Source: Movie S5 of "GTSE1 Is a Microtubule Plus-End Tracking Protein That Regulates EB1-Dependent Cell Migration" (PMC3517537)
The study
The authors tag GTSE1, a protein earlier seen along interphase microtubule networks in antibody stainings, with GFP. They ask where it sits in living cells, whether its location involves the microtubule-binding protein EB1, and what it does in cultured human cells.

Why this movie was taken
It is the wild-type reference for a companion movie of GTSE1-GFP with point mutations in two short 'SKIP'-like motifs. The cells are a clonal line of human U2OS cells stably expressing RNAi-resistant wild-type GTSE1-GFP from a bacterial artificial chromosome (line GTSE1 WT 204). There is one grey-scale panel with several cells in view; brightness reports GTSE1-GFP. No separate microtubule or DNA marker is described for this movie. Live widefield fluorescence at 37°C; the printed 'W=520' is probably the emission wavelength in nm. 31 frames, about 1 s apart, with a printed clock running from 0 to 29.943 s. Scale bar 30 µm.

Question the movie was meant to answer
Where in the cell is wild-type GTSE1-GFP found, and how does its signal behave over time?

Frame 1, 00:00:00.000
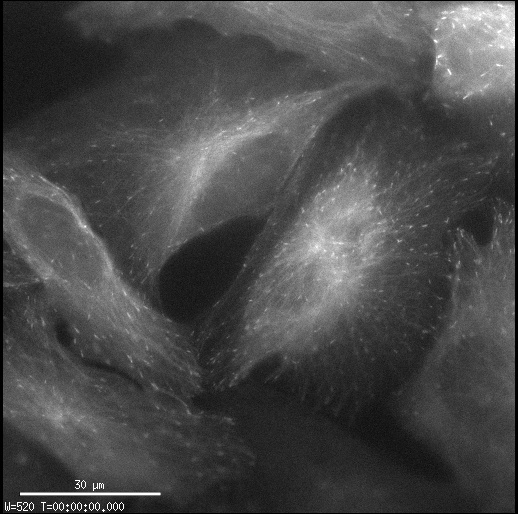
These U2OS cells appear to be in interphase, each organising its microtubules into an array that fans out from near the nucleus, with dynamic plus ends facing the periphery. Tubulin adds at growing plus ends, where EB1 is known to recognise the fresh lattice and turn over quickly, forming comets. EB1 recruits many partners through short SxIP motifs, a class that includes SKIP, so GTSE1's two motifs could let it ride growing ends. This wild-type line gives the pattern against which the motif mutant will be judged.

GTSE1-GFP already occupies several pools. In the central cell, short bright dashes point outward from a bright focus, probably the centrosome region, and continue to the cell margin, as expected for plus ends. Fainter fibres in this cell and its elongated neighbour suggest weaker binding along the microtubule lattice, over a diffuse cytoplasmic pool. The oval nuclear areas show no clear enrichment. The compact cell at the upper edge has brighter dashes over a strong haze, perhaps because it is thicker or expresses more protein.

A single frame cannot separate growing ends from static patches or transported particles. If the dashes are comets, they should advance outward along their long axes, at roughly 0.1–0.4 µm per second in comparable cells.

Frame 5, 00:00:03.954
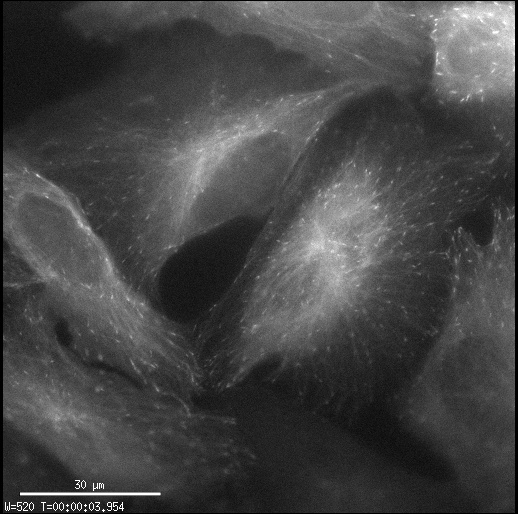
Microtubule plus ends are probably growing outward through these cells, carrying GTSE1-GFP with them. In the thin arm of the central cell, dashes step along their own long axes toward the margin while the bright perinuclear focus stays put. The clearer ones shift by roughly their own length over 4 s, about 0.2–0.3 µm per second, which fits tubulin addition and argues against static patches. In the compact bright cell, several short dashes now line the lower margin, pointing outward, as if ends were reaching the cortex.

A growing end holds EB proteins only briefly, so GTSE1 is probably binding fresh lattice and letting go behind it, although neither EB1 nor turnover is imaged here. Outward cargo transport is less likely, since the dashes move slowly and mostly one way. The fainter fibres persist, supporting a weaker lattice pool. Several nuclei are dimmer than the cytoplasm beside them, and by about the same margin as at the start, so GTSE1-GFP is probably kept largely out of the nucleus; some of the signal over a nucleus in widefield must come from cytoplasm above and below it.

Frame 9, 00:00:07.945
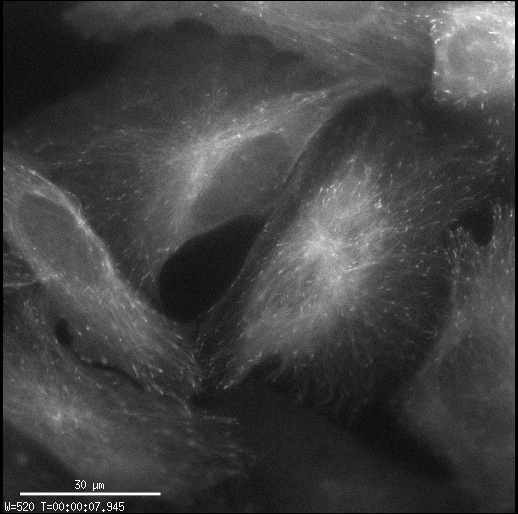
GTSE1-GFP keeps tracking what are probably growing microtubule plus ends, with no net redistribution: individual dashes move on while the overall pattern holds, as expected if ends keep starting, growing and stopping. At the lower margin of the compact bright cell, dashes have advanced outward by about 1–2 µm in 4 s and now project at its edge, matching the earlier speed estimate. In the central cell, dashes still radiate from a focus that does not move, supporting a centrosome-anchored array.

Even the most compact bright spot behaves like moving ends. On the far flank of the central cell's bright region, a tight group of dashes looks like one fixed spot, but its centre moves outward by about 0.7 µm in 4 s and one dash has begun to project from its leading side. Several ends growing close together explain this better than a static GTSE1 cluster, and their overlap may hide part of each end's movement. Near that cell's lower margin, signal follows gently curved fibres, perhaps microtubules bending as they meet the cortex. These fibres fit the weaker lattice pool, although comet tails and out-of-focus signal could contribute.

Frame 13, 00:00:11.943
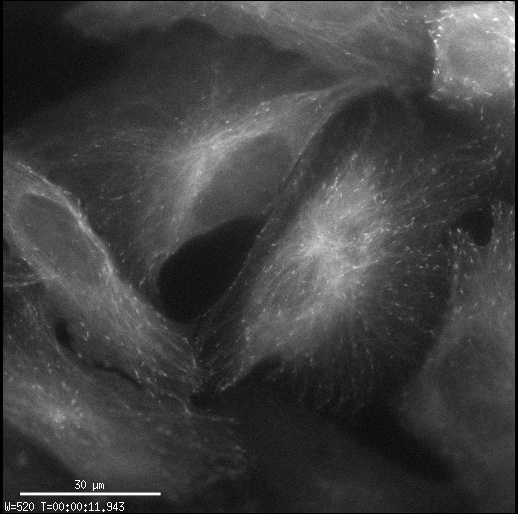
GTSE1-GFP is probably lost from microtubule ends that stop growing, while other ends keep carrying it outward. Along the lower margin of the compact bright cell, several dashes that projected at the edge have faded, yet another moves obliquely toward the margin and one just beyond it advances away by about 1–2 µm. In other cells, EB comets fade when an end pauses or starts to shrink, because little fresh lattice remains to bind. The same could happen to GTSE1 here, although an end leaving focus would also fade, and no shrinking microtubule is traceable.

The tight bright group on the central cell's far flank now separates into several short dashes that fan apart, and one of them travels about 1.3 µm outward in 4 s without lasting dimming. The brightness of the group therefore came from ends crossing close together, and it falls as they diverge. Elsewhere in that cell, dashes continue to radiate from the steady central focus and fainter fibres remain, so GTSE1 is exchanging locally without visible redistribution across the cell.

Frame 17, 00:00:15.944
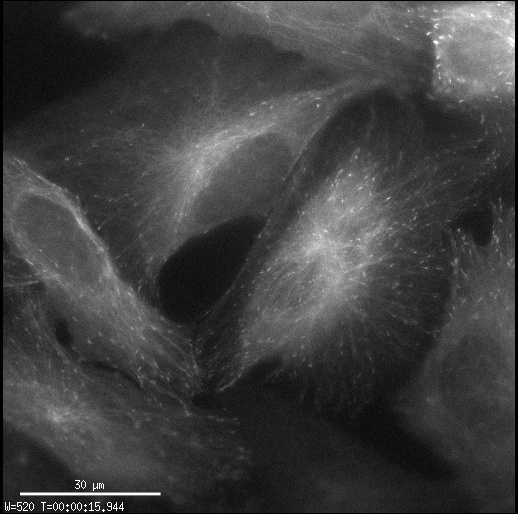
GTSE1-GFP remains at a steady state in which dashes are replaced locally while the population of marked ends stays similar. In the compact bright cell, the lower margin now carries fewer distinct dashes, while many bright ones line the side facing its neighbour. Some of these head outward across that edge and others, nearer the lower corner, run along it. This probably reflects different microtubule ends reaching different stretches of cortex, rather than GTSE1 being moved between regions.

Dash length offers a rough estimate of how long binding persists. Most are about 1–1.5 µm long, so at the measured pace of about 0.23 µm per second, any point on the lattice would stay strongly decorated for only several seconds. That would fit recognition of a short-lived lattice state, as EB1 shows elsewhere, though blur makes it approximate.

Most dashes on the central cell's upper flank still advance at about 0.25 µm per second. The clear exception is a bright spot right at the side margin of the compact cell, which stays in place over these 4 s. It could be an end held up at the cortex that keeps its GTSE1, or a place where successive ends arrive. The perinuclear focus and fainter fibres persist.

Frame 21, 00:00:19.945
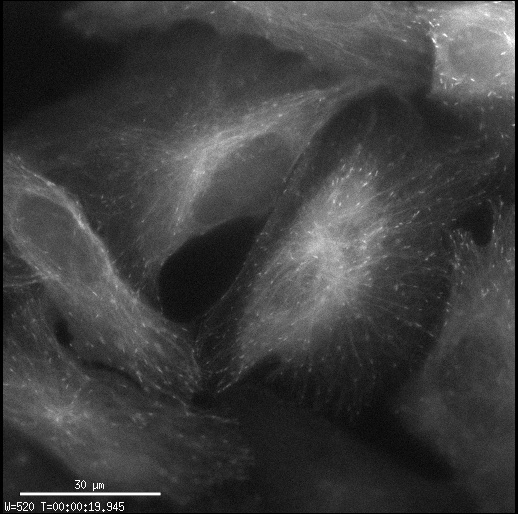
GTSE1-GFP continues to mark microtubule ends along paths that several ends appear to share. In the central cell's arm, dashes line up in single file along oblique tracks leading away from the perinuclear focus, as if new ends were following earlier microtubules or growing within loose bundles. Some of these dashes now sit at the outer end of a faint fibre, as expected if GTSE1 binds the lattice weakly and the growing tip more strongly, although the fibres could also be clearer from a small focus change.

In the compact cell, dashes have reappeared near the lower margin, several lying oblique or nearly parallel to the edge. Those ends may be growing along the cortex instead of stopping against it.

The group of dashes on the central cell's upper flank persists because its members keep advancing outward, mostly at about 0.2–0.3 µm per second, while others fade or join. A region can therefore stay bright without any single end staying put. Overall distribution is unchanged.

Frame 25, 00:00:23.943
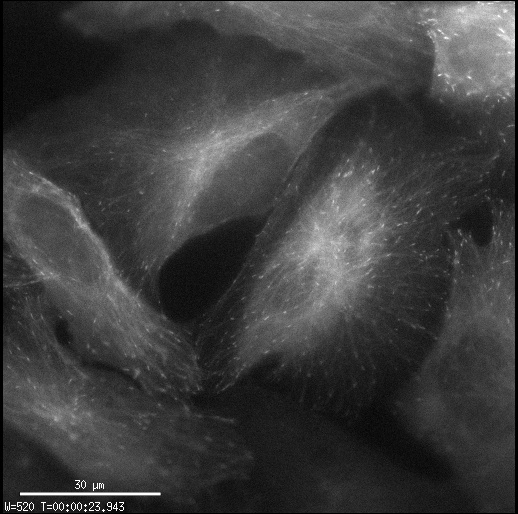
GTSE1-GFP seems to stay with individual microtubule ends through seconds of continuous growth. In the central cell's arm, a short file of dashes advances toward the margin in small steps, about 1 µm in 4 s (roughly 0.25 µm per second), keeping similar length and brightness. That steady pace suits tubulin addition better than motor-driven cargo, which often runs faster and in bursts, and is close to the mean EB3 comet speed of 13 µm per minute reported in U2OS cells (PMC3404095). Because the advance is close to one dash length and leaves no equally bright trail, GTSE1 is probably dropping off older lattice about as fast as it loads at the tip, drawing on the diffuse cytoplasmic pool; molecules carried along with the tip would look similar.

Other ends lose their mark: some bright dashes within the central cell's upper flank fade while neighbours persist, perhaps through pausing, shrinkage or leaving focus. In the compact cell, dashes near its lower corner stay crowded and point in different directions, yet most still advance by about 0.6–1 µm in 4 s, so these ends are probably still growing beside the cortex. The perinuclear focus and fainter fibres persist, and the overall distribution stays steady.

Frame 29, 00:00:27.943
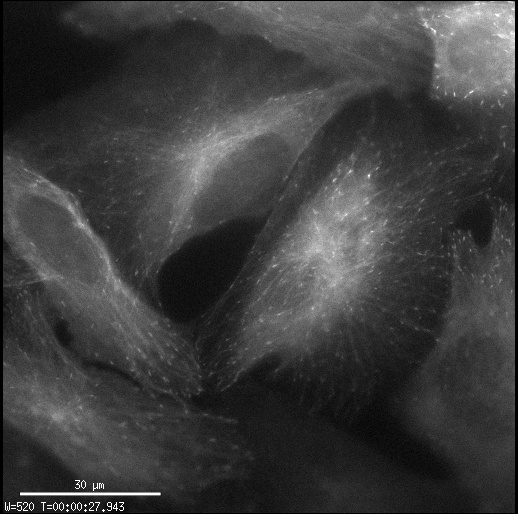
GTSE1-GFP remains concentrated at what are probably growing microtubule plus ends, with individual ends behaving differently while the cell-wide pattern holds. On the central cell's upper flank, one bright dash advances by about 0.6 µm over the last 2 s, the ordinary pace here, while a neighbouring spot becomes conspicuous only at the end, perhaps a newly loaded tip or two ends overlapping. At the compact cell's lower margin, an oblique bright dash advances by about 0.4 µm over the same 2 s, while short dashes beside it head more directly outward, so ends are probably still growing as they approach the cortex at different angles.

The fan along the central cell's lower margin looks fainter, but since the start it has lost no more signal than the cell-free gap between cells, and its dashes still move at about 0.24 µm per second. The dimming is therefore mostly falling background, and bleaching probably contributes, rather than GTSE1 leaving these ends. Moving dashes fit rapid binding and release, but photobleaching recovery would be needed to show it, and this movie alone cannot test EB1 dependence.

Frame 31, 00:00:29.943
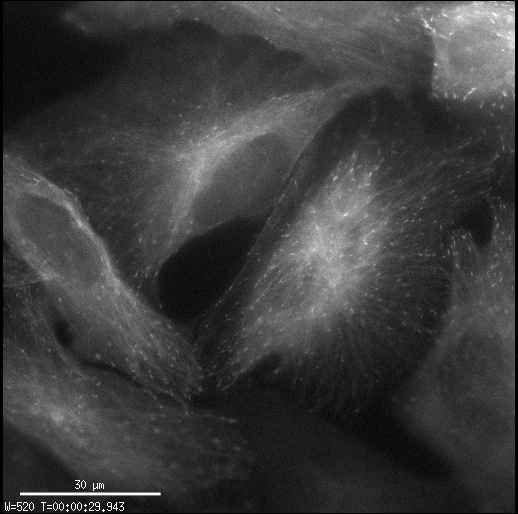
GTSE1-GFP ends the movie as it began, concentrated on what are probably growing microtubule plus ends, with weaker signal along fibres and a diffuse cytoplasmic pool, and no visible nuclear enrichment. On the central cell's upper flank, the brightest dash moves outward by about 0.4 µm in 2 s while dimming, so its end is apparently still growing at close to the usual pace; the dimming could mean less GTSE1 at the tip, overlapping ends separating, or drift out of focus. In the compact cell, the oblique dash at the lower margin again advances by about 0.4 µm and stays bright, so this end keeps both its growth and its GTSE1 as it nears the cortex.

The central cell's lower fan still reaches the margin with moving dashes, which supports background loss and bleaching, rather than GTSE1 loss, as the reason it looks fainter. Across 30 s the ends turn over locally while the cell-wide pattern holds, at a nearly constant median speed of about 0.23 µm per second. This gives the baseline for the SKIP mutant: losing the moving dashes there would implicate those motifs in tip recruitment.

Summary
These U2OS cells, apparently in interphase, organise microtubules that probably grow outward from near the nucleus by adding tubulin at their plus ends. GTSE1-GFP marks what are probably those ends as short dashes, mostly 1–1.5 µm long, with weaker signal along fibres and in the cytoplasm. At 0 s, dashes already radiate from a bright focus in the central cell. They advance along their long axes at a median of about 0.23 µm per second, and this pace stays nearly constant from start to finish. Few dashes stay still; one bright spot at the compact cell's side margin holds its place from about 10 to 19 s. A tight bright group on the central cell's far flank moves outward and splits into separate dashes by about 12 s. Individual marks fade or are replaced: dashes at the compact cell's lower margin thin out at about 13–17 s, then return by about 20 s, and those there at 28–30 s are still advancing. The focus and the cell-wide pattern persist through 29.943 s, so local turnover of marked ends occurs without visible redistribution of GTSE1 across the cell. The whole field dims gradually, cell-free areas included, which fits falling background and bleaching.

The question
Wild-type GTSE1-GFP is found in moving dashes that behave like growing microtubule plus ends, more weakly along fibres, and diffusely in the cytoplasm, with nuclei dimmer than the cytoplasm throughout. The dashes advance mostly outward, fade and are replaced, while the overall distribution stays steady. Their speed matches the mean growth speed of 13 µm per minute (about 0.22 µm per second) reported for EB3 comets in U2OS cells (PMC3404095). The movie answers location and behaviour clearly at the level of pattern, but identifies the structures only partly, because neither microtubules nor EB1 are imaged. The 0 and 29.943 s frames show the stable distribution; 0 to 7.945 s and 19.945 to 23.943 s show movement. Fading could also reflect focus or bleaching. This movie alone does not test EB1 dependence or the role of the SKIP-like motifs. In the companion movies of the motif mutant and of EB1-depleted cells, most tracked spots stay nearly still and fields of advancing dashes are missing, which supports both.

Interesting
First, the compact cell is much brighter than its neighbours throughout, although the line is clonal. It may be thicker, or in S or G2, since GTSE1 protein is low in G1 and rises in S and G2 in other human cells (PMC11230433). Confidence in a cell-cycle cause is low; a cycle reporter with volume-corrected GFP measurements would test it.

Second, dashes in the central cell's arm line up in single file (19.945–23.943 s), suggesting that ends follow existing microtubules or loose bundles. Confidence is moderate for shared paths, low for guidance. Two-colour imaging with tubulin, plus track analysis, would test it.

Third, faint fibres persist alongside the dashes, suggesting that GTSE1 also binds older lattice, perhaps independently of tip recruitment. In the companion motif-mutant and EB1-depletion movies, fibre-like signal remains where moving dashes are largely missing, which favours two separable modes. Confidence is moderate, since out-of-focus comets and their tails contribute to the fibres here, and fibre strength was not compared between the lines. Imaging with tubulin and photobleaching of fibres and tips would test how firmly each pool is bound.

